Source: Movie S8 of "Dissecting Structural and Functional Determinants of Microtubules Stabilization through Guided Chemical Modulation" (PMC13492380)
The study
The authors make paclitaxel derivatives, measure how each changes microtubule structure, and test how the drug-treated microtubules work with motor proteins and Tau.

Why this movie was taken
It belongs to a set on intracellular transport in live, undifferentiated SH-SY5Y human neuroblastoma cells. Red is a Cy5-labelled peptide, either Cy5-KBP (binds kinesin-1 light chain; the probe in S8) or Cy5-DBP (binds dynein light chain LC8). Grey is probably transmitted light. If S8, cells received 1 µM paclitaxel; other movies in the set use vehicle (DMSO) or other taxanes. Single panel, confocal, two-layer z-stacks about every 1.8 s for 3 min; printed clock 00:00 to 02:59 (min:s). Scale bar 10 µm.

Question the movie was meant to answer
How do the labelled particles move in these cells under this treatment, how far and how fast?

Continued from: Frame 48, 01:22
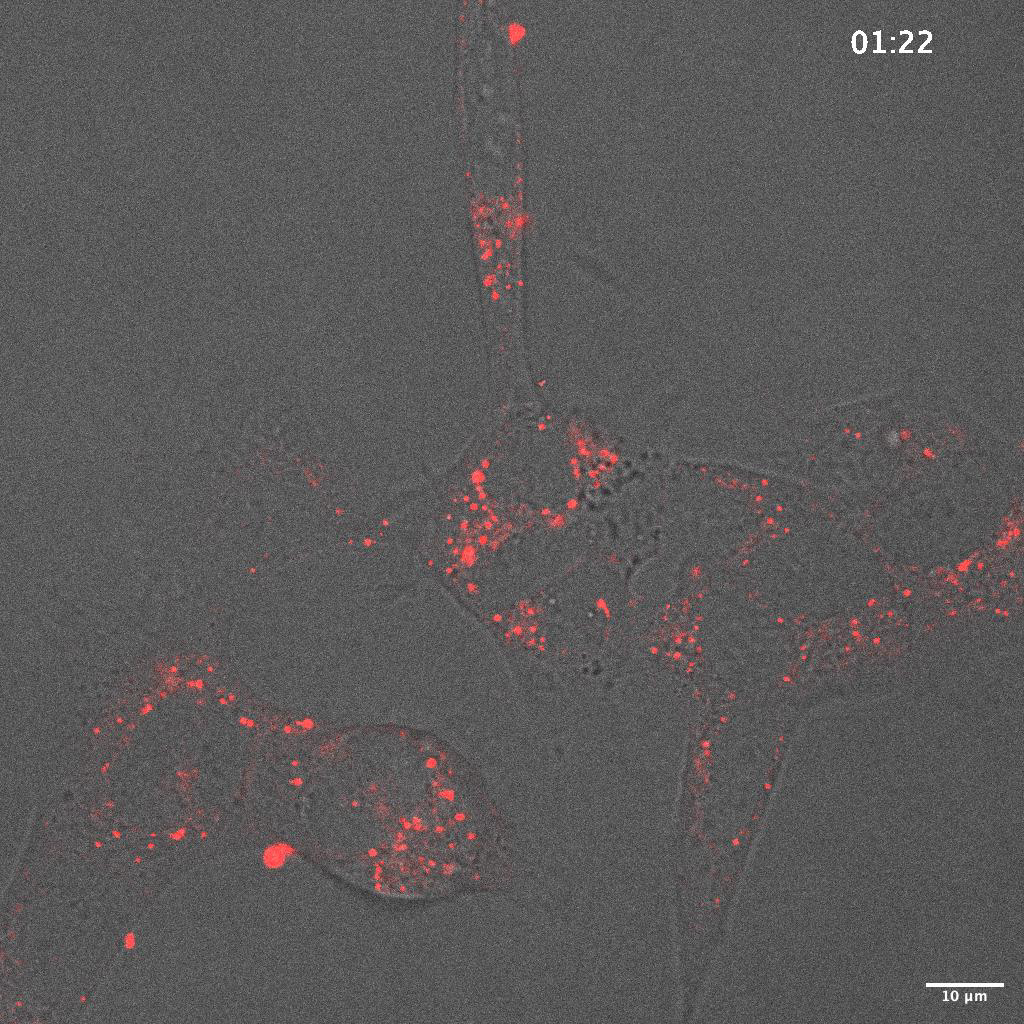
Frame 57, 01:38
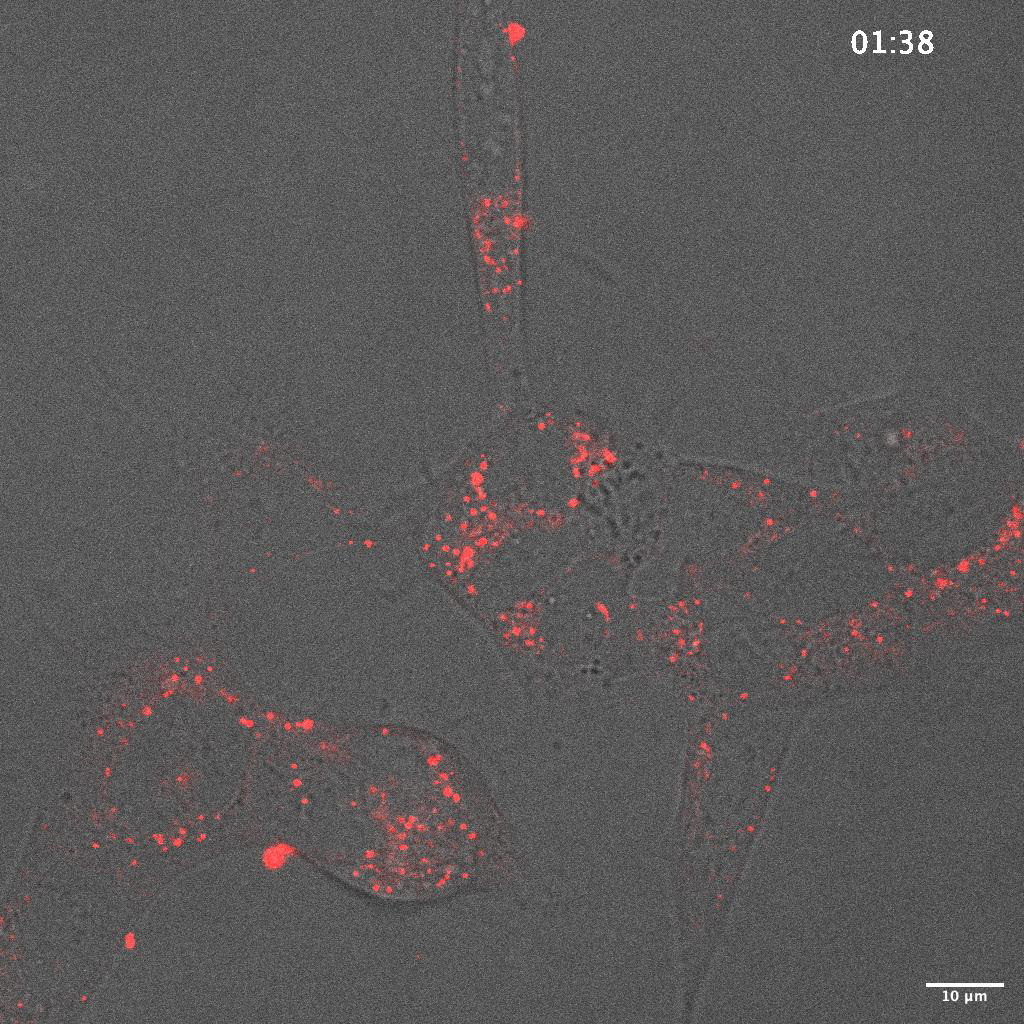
The cells continue the clearest run so far, in the leftward extension. After its reversal, the same compartment keeps going for another 3.3 µm by 01:29 and then fades beyond 01:31, giving about 6.7 µm in one direction since 01:19 at roughly 0.6 µm/s. Its near-straight path, steady steps and independence from the still neighbour beside it fit a motor walking along a microtubule much better than diffusion or a passage through focus. The run heads away from the junction with the central cells and toward the spot-free oval that is probably this cell's own nucleus. That direction would suit dynein if minus ends lie there, but polarity is not shown.

Elsewhere most compartments stay confined, with neighbours separating or shifting only a few micrometres. At the junction between the rounded cell and its neighbour, compartments settle into a short row by 01:38. The elongated structure in the central group keeps its place and curves into an arc, consistent with a flexible tubule, adjoining vesicles or surface aggregate. In the open space between the cells, a clump appears at 01:29 and is gone by 01:35, probably drifting extracellular aggregate again.

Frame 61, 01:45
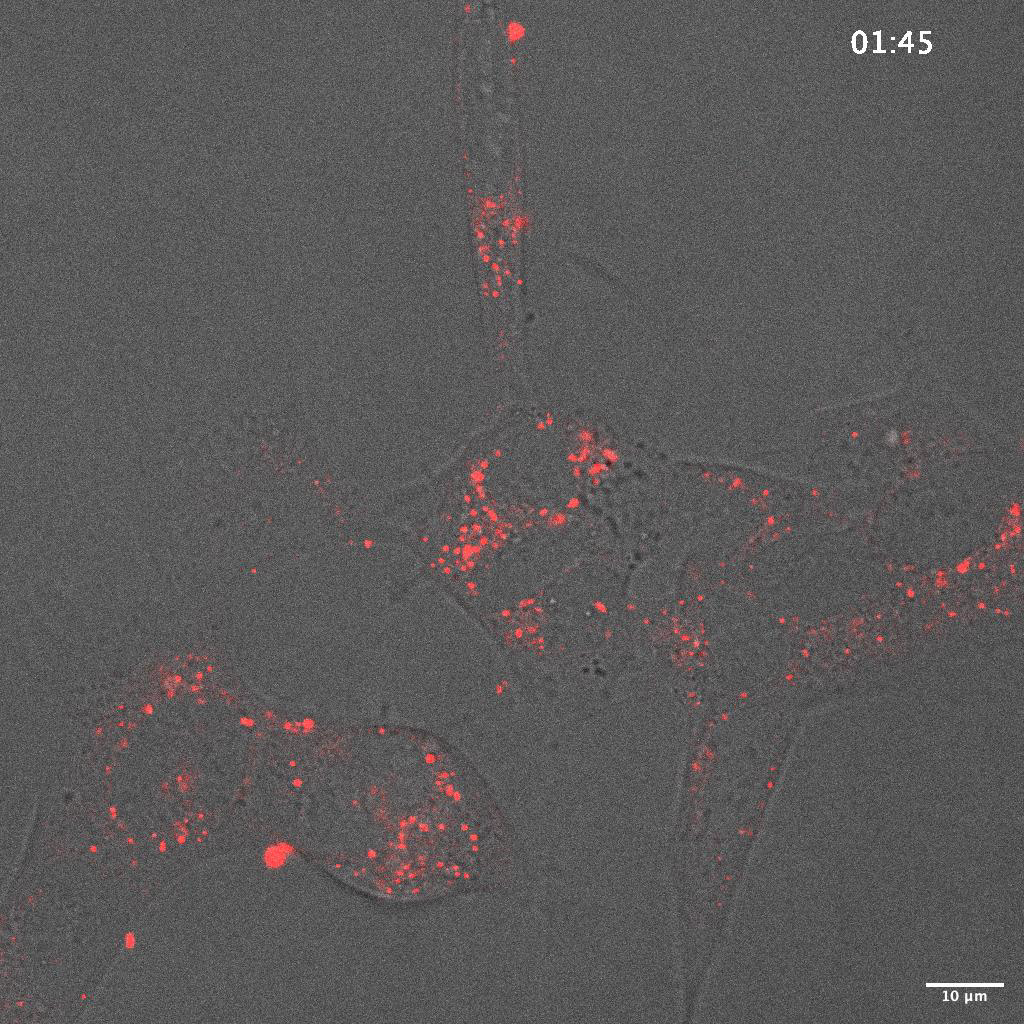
The cells still confine most of their labelled compartments, and none makes a sustained run over these seven seconds. In the clear part of the central group, the curved structure holds its shape until 01:40, then shortens from about 3 µm to a compact body by 01:45, losing mainly its lower end while the upper end stays put. A tubular endosome retracting or rounding up would do this, but so would a tubule or surface aggregate tilting out of the imaged layers, or one of two adjoining vesicles leaving them.

Between the nearby perinuclear clusters, a hazy compartment sharpens in place by 01:45, while one along the lower extension blurs in place by 01:40; both suggest small vertical movements. The group in the broad process again only reshuffles.

In the open space between the cells, a clump emerges faintly at 01:42, brightens, then shrinks at nearly the same position, probably aggregate passing through focus rather than cargo. Nothing here distinguishes drug-altered tracks from ordinary crowding.

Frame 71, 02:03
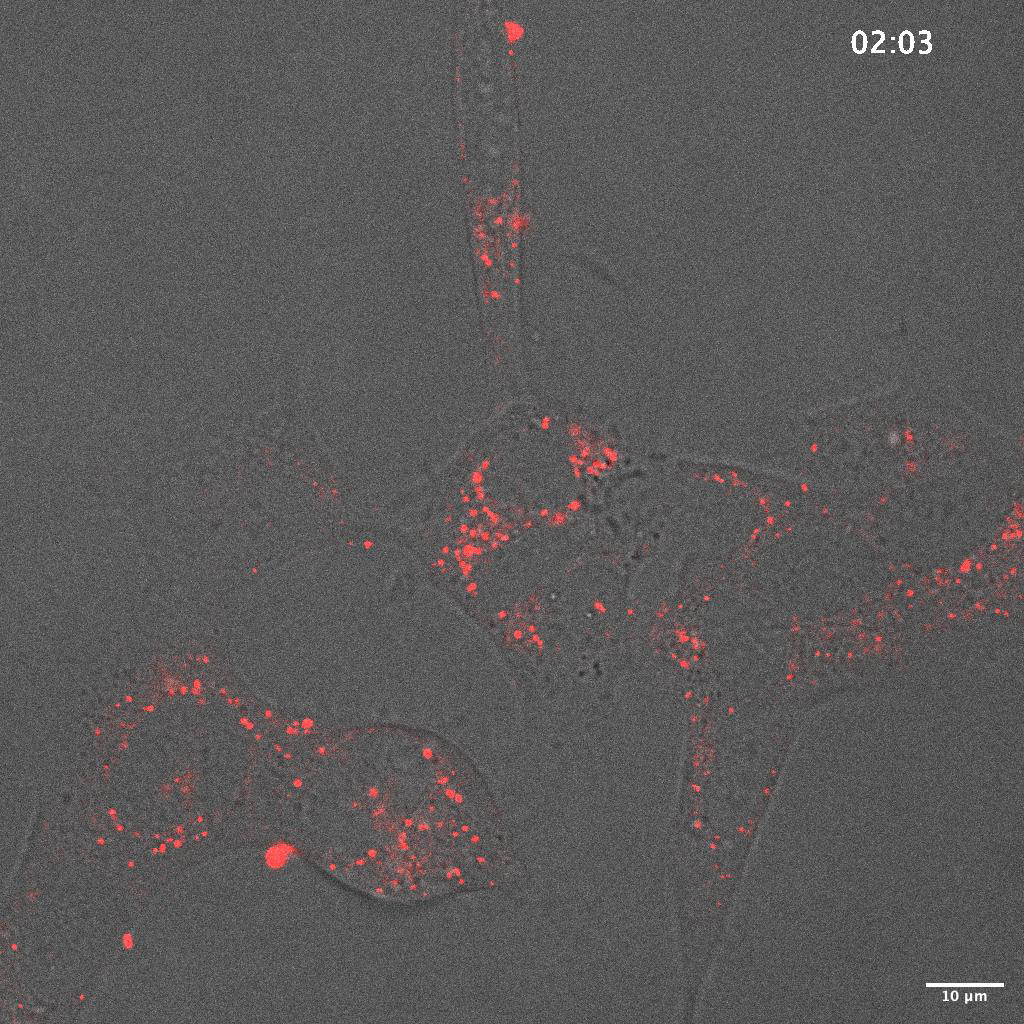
The cells confine most of their labelled compartments, but two in the rounded cell travel with direction. One near the lower edge, already moving at 01:42, slides on by 01:49, about 3.1 µm in all at roughly 0.4 µm/s, then fades. Another, in the right half of that cell, creeps inward about 3 µm over the whole interval, passing close to compartments that stay put. Such a slow drift could be repeated short pulls by motors, or motors opposing each other, rather than one continuous run.

Along one side of the lower extension, a hazy stretch fills into a column by 01:54, and by 02:03 it shows distinct compartments spaced over roughly 8 µm. Vesicles spread along a shared microtubule bundle would look like this. However, no single compartment can be followed along the column, and a similar row resolved here earlier, so a return into focus is at least as likely. At the opposite edge, one compartment barely moves.

In the clear part of the central group, the compact body dims by 01:50 and returns, briefly elongated, by 01:57 at almost the same place, which weakens my tubule-retraction reading and favours tilting or vertical movement. The free clump swells by 01:49, fades, returns by 01:57 and is gone by 02:03, as aggregate drifting through focus would.

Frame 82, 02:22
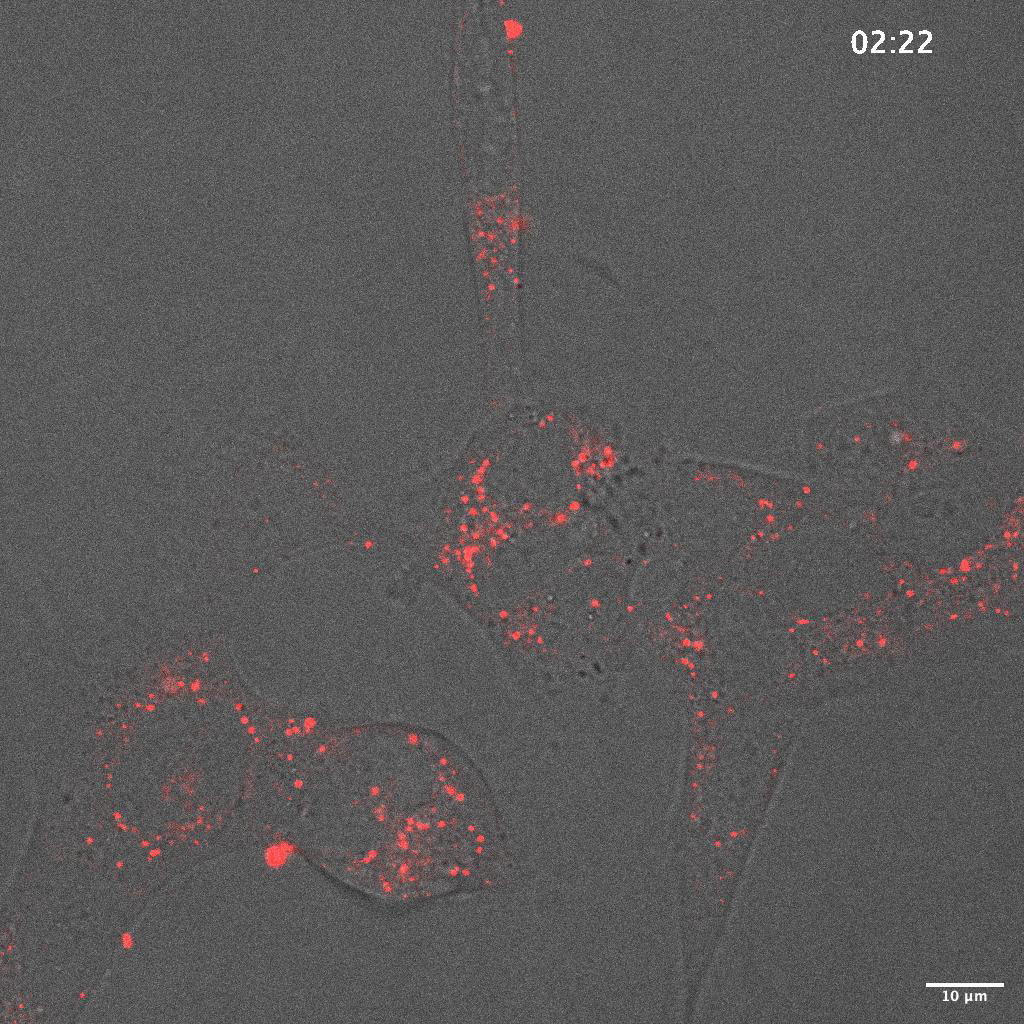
The cells now show their busiest spell of directed movement. In the rounded cell, the large compartment that slid earlier moves again along the inside of the upper margin, about 3.3 µm in all with most of it between 02:06 and 02:10 at roughly 0.6 µm/s, then holds nearly still. A second compartment leaves the row behind it and slides about 2.8 µm along the same margin between 02:15 and 02:20. A third, in the right half of the cell, ends a pause and moves about 2.8 µm inward at about 0.5 µm/s. They move at different moments and pass neighbours that stay fixed, so motors engaging and stopping on individual vesicles explain this better than cytoplasmic flow or cell rotation.

In the broad process, a compartment below the packed group runs about 3.3 µm outward from it between 02:06 and 02:10, about 0.9 µm/s, and is lost by 02:12. In the cell group to the right, another slides about 3.4 µm by 02:17. Directions differ and filament polarity is unknown, so neither kinesin nor dynein can be assigned.

Elsewhere, the column in the lower extension blurs and resolves again without visible sliding. The compact body in the central group persists almost in place, while a new compartment above it emerges from faint haze, probably by coming into focus.

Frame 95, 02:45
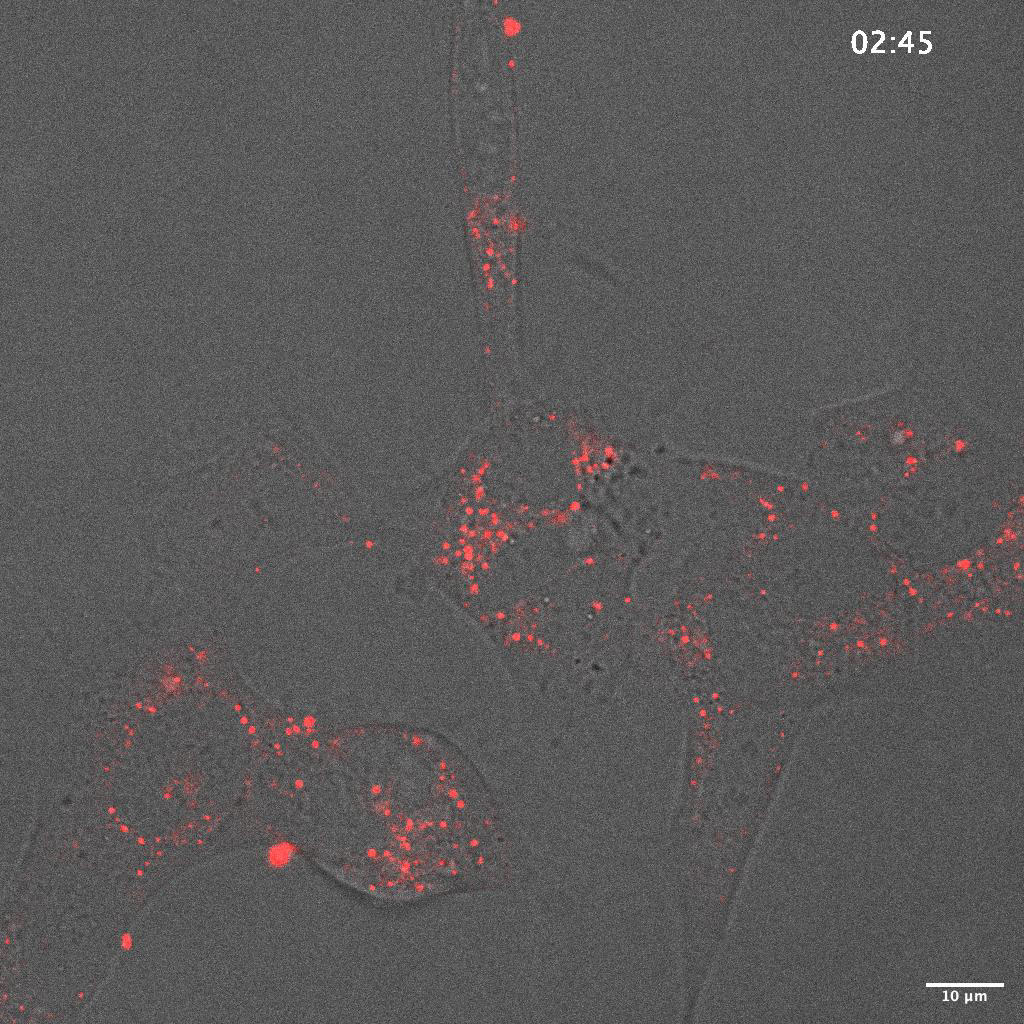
The cells make their clearest bidirectional transport in the lower part of the broad process. A compartment coming from the central-cell end runs about 4.9 µm toward the packed group between 02:31 and 02:38, averaging 0.7 µm/s and briefly reaching about 1.1 µm/s. What is probably the same compartment then turns, moves about 2.4 µm back by 02:43, and is heading toward the group again at 02:45. Straight paths at this speed, in both directions along one narrow track, fit a vesicle carried by opposing motors, as when dynein and kinesin share a vesicle (PMC10662051). A second compartment follows part of the same path. The microtubules here therefore still support runs in both directions, although which direction is plus-ended is not shown.

Elsewhere most compartments stay confined. In the rounded cell, those that slid along the upper margin are parked and shift by only about 1 µm. In the lower extension, compartments near its upper end sharpen while others fade in place, and none visibly slides up the column, so a change in depth is likely. The compact body in the central group dims by about 02:36 and recovers nearly in place.

The free clump returns by 02:31, stays bright to about 02:40 and is then gone, again as drifting aggregate would. None of this isolates a paclitaxel effect.

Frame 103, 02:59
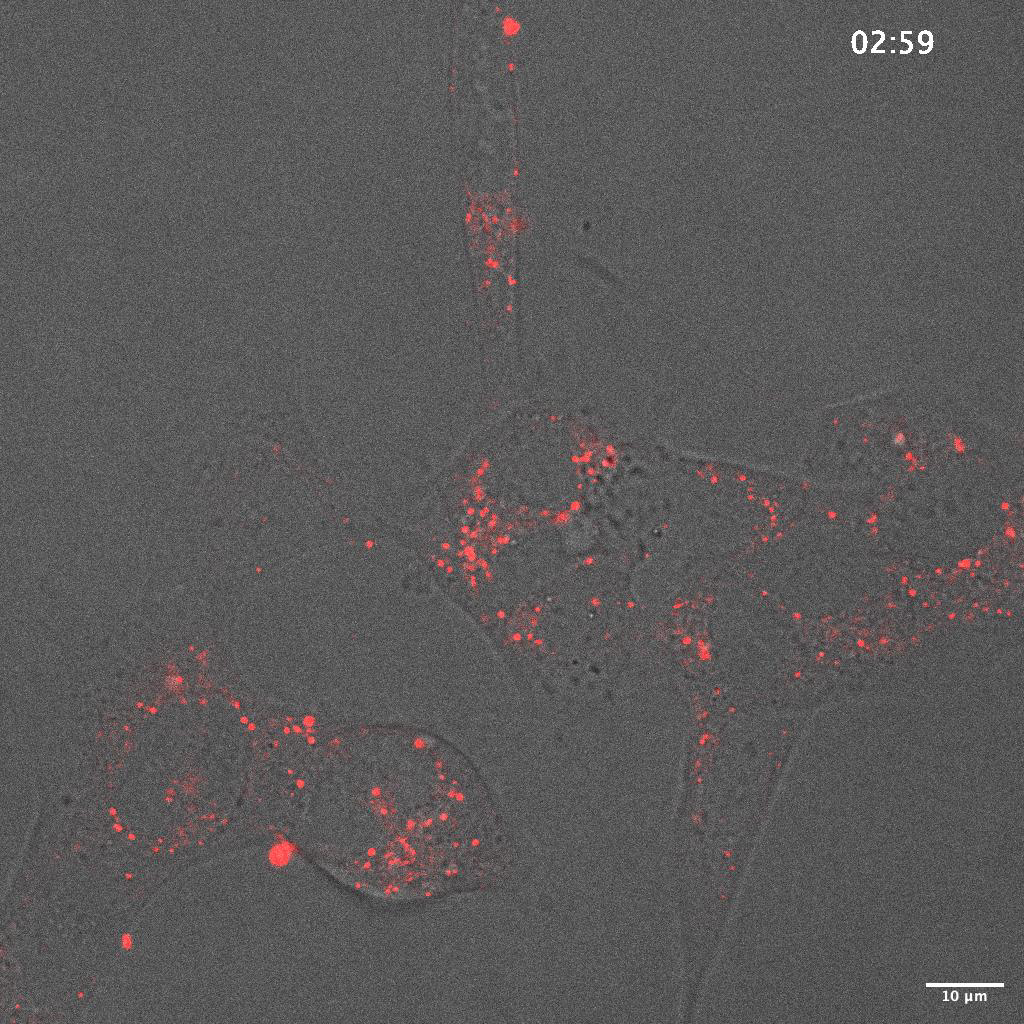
The cells end the movie with most labelled compartments still confined near the nuclei and in the broad process, but directed moves continue. In the cell just above the lower extension, a compartment leaves a hazy neighbour and slides about 3.7 µm between 02:50 and 02:59, roughly 0.4 µm/s, staying bright to the last frame. In the broad process, the compartment that had turned back reaches the lower edge of the packed group by 02:47 and slows there, which fits arrival in a crowded or tethering region. The rounded cell's upper compartment brightens almost in place, and many in the broad process grow hazy, through vertical movement or loss of dye signal.

In the lower extension, compartments become distinct again farther along by 02:50 and then stay within about a micrometre, which fits a change in depth.

Over three minutes the cells show occasional runs of about 2 to 7 µm, several ending in a stop and at least two followed by a reversal, set against a mostly confined population. Crowding, tethering or opposing motors could hold the rest, and thin imaging sampled every two seconds breaks up or misses some fast runs. Whether paclitaxel changes transport needs many cells compared with vehicle.

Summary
SH-SY5Y cells move organelles along microtubules using kinesin and dynein. Here the Cy5 peptide, probably KBP, marks discrete compartments, likely endosomes or lysosomes, that need not be carried by kinesin-1. From 00:00 to 02:59 the cells keep most of these compartments beside nuclei, including the packed group of the broad process. Most only reshuffle, which fits crowding, tethering or balanced motors.

A minority make directed runs. The longest covers about 6.7 µm in the leftward extension (01:19–01:29), after a reversal. Another runs 4.9 µm in the lower broad process (02:31–02:38), and what is probably the same compartment then turns back and forth. In the rounded cell, three compartments slide about 3 µm each between 02:01 and 02:20, at different moments and past still neighbours. Motors engaging, stopping and sometimes opposing each other explain this best. Other changes are better explained by depth: the compact body in the central group repeatedly fades and returns almost in place, and the lower extension's column blurs and sharpens without visible sliding. The free clump drifts more than 30 µm overall in one general direction, so it is probably aggregate carried by the medium.

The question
The movie answers this for single compartments. Among those that could be followed for at least 20 s, the typical shift in about 9 s is 0.3 µm, and about 12% ever move more than 2 µm in that time. Directed runs cover roughly 2 to 7 µm at about 0.3 to 0.9 µm/s, as at 00:03–00:10, 01:19–01:29 and 02:31–02:38, and slower creeping at about 0.2 µm/s also occurs. Thin stacks every 1.8 s break up or miss some fast runs, so these are lower limits.

File order supports this being the KBP movie with paclitaxel. What is by the same order the vehicle KBP movie shows similar run speeds, and about 22% of its compartments move more than 2 µm in 9 s. That is one field each, with cells of different shape and crowding, so it does not show a drug effect; the authors found no specific correlation between KBP movement and lattice changes. Neither motor can be assigned without filament polarity.

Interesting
1. The broad process, lower extension and leftward extension are probably slender or flat cell bodies. Each has an oval that compartments hardly enter throughout, with nucleolus-like bodies inside. The packed group is then juxtanuclear, and the columns of compartments lie between nucleus and cell edge. Moderate to high confidence; test with a live DNA dye.

2. In the rounded cell, the large compartment near the upper margin advances about 5 µm between 00:00 and 02:59 and can be followed throughout. It does not creep evenly: it moves about 1.8 µm from 00:28 to 00:33 and 3.3 µm from 02:01 to 02:10, with long holds and small drifts between. Intermittent motor engagement with tethering would do this, and cytoplasmic flow less well, because neighbours stay still. High confidence in the path, moderate in the cause. Track it with labelled microtubules, then depolymerise them.

3. Beside a nucleus in the central group, dark granules cluster next to labelled compartments but appear mostly unlabelled. They could be lipid droplets or vacuoles that the peptide does not enter. Confident they persist, unsure of identity; test with lipid-droplet and lysosome dyes in treated and vehicle cells.

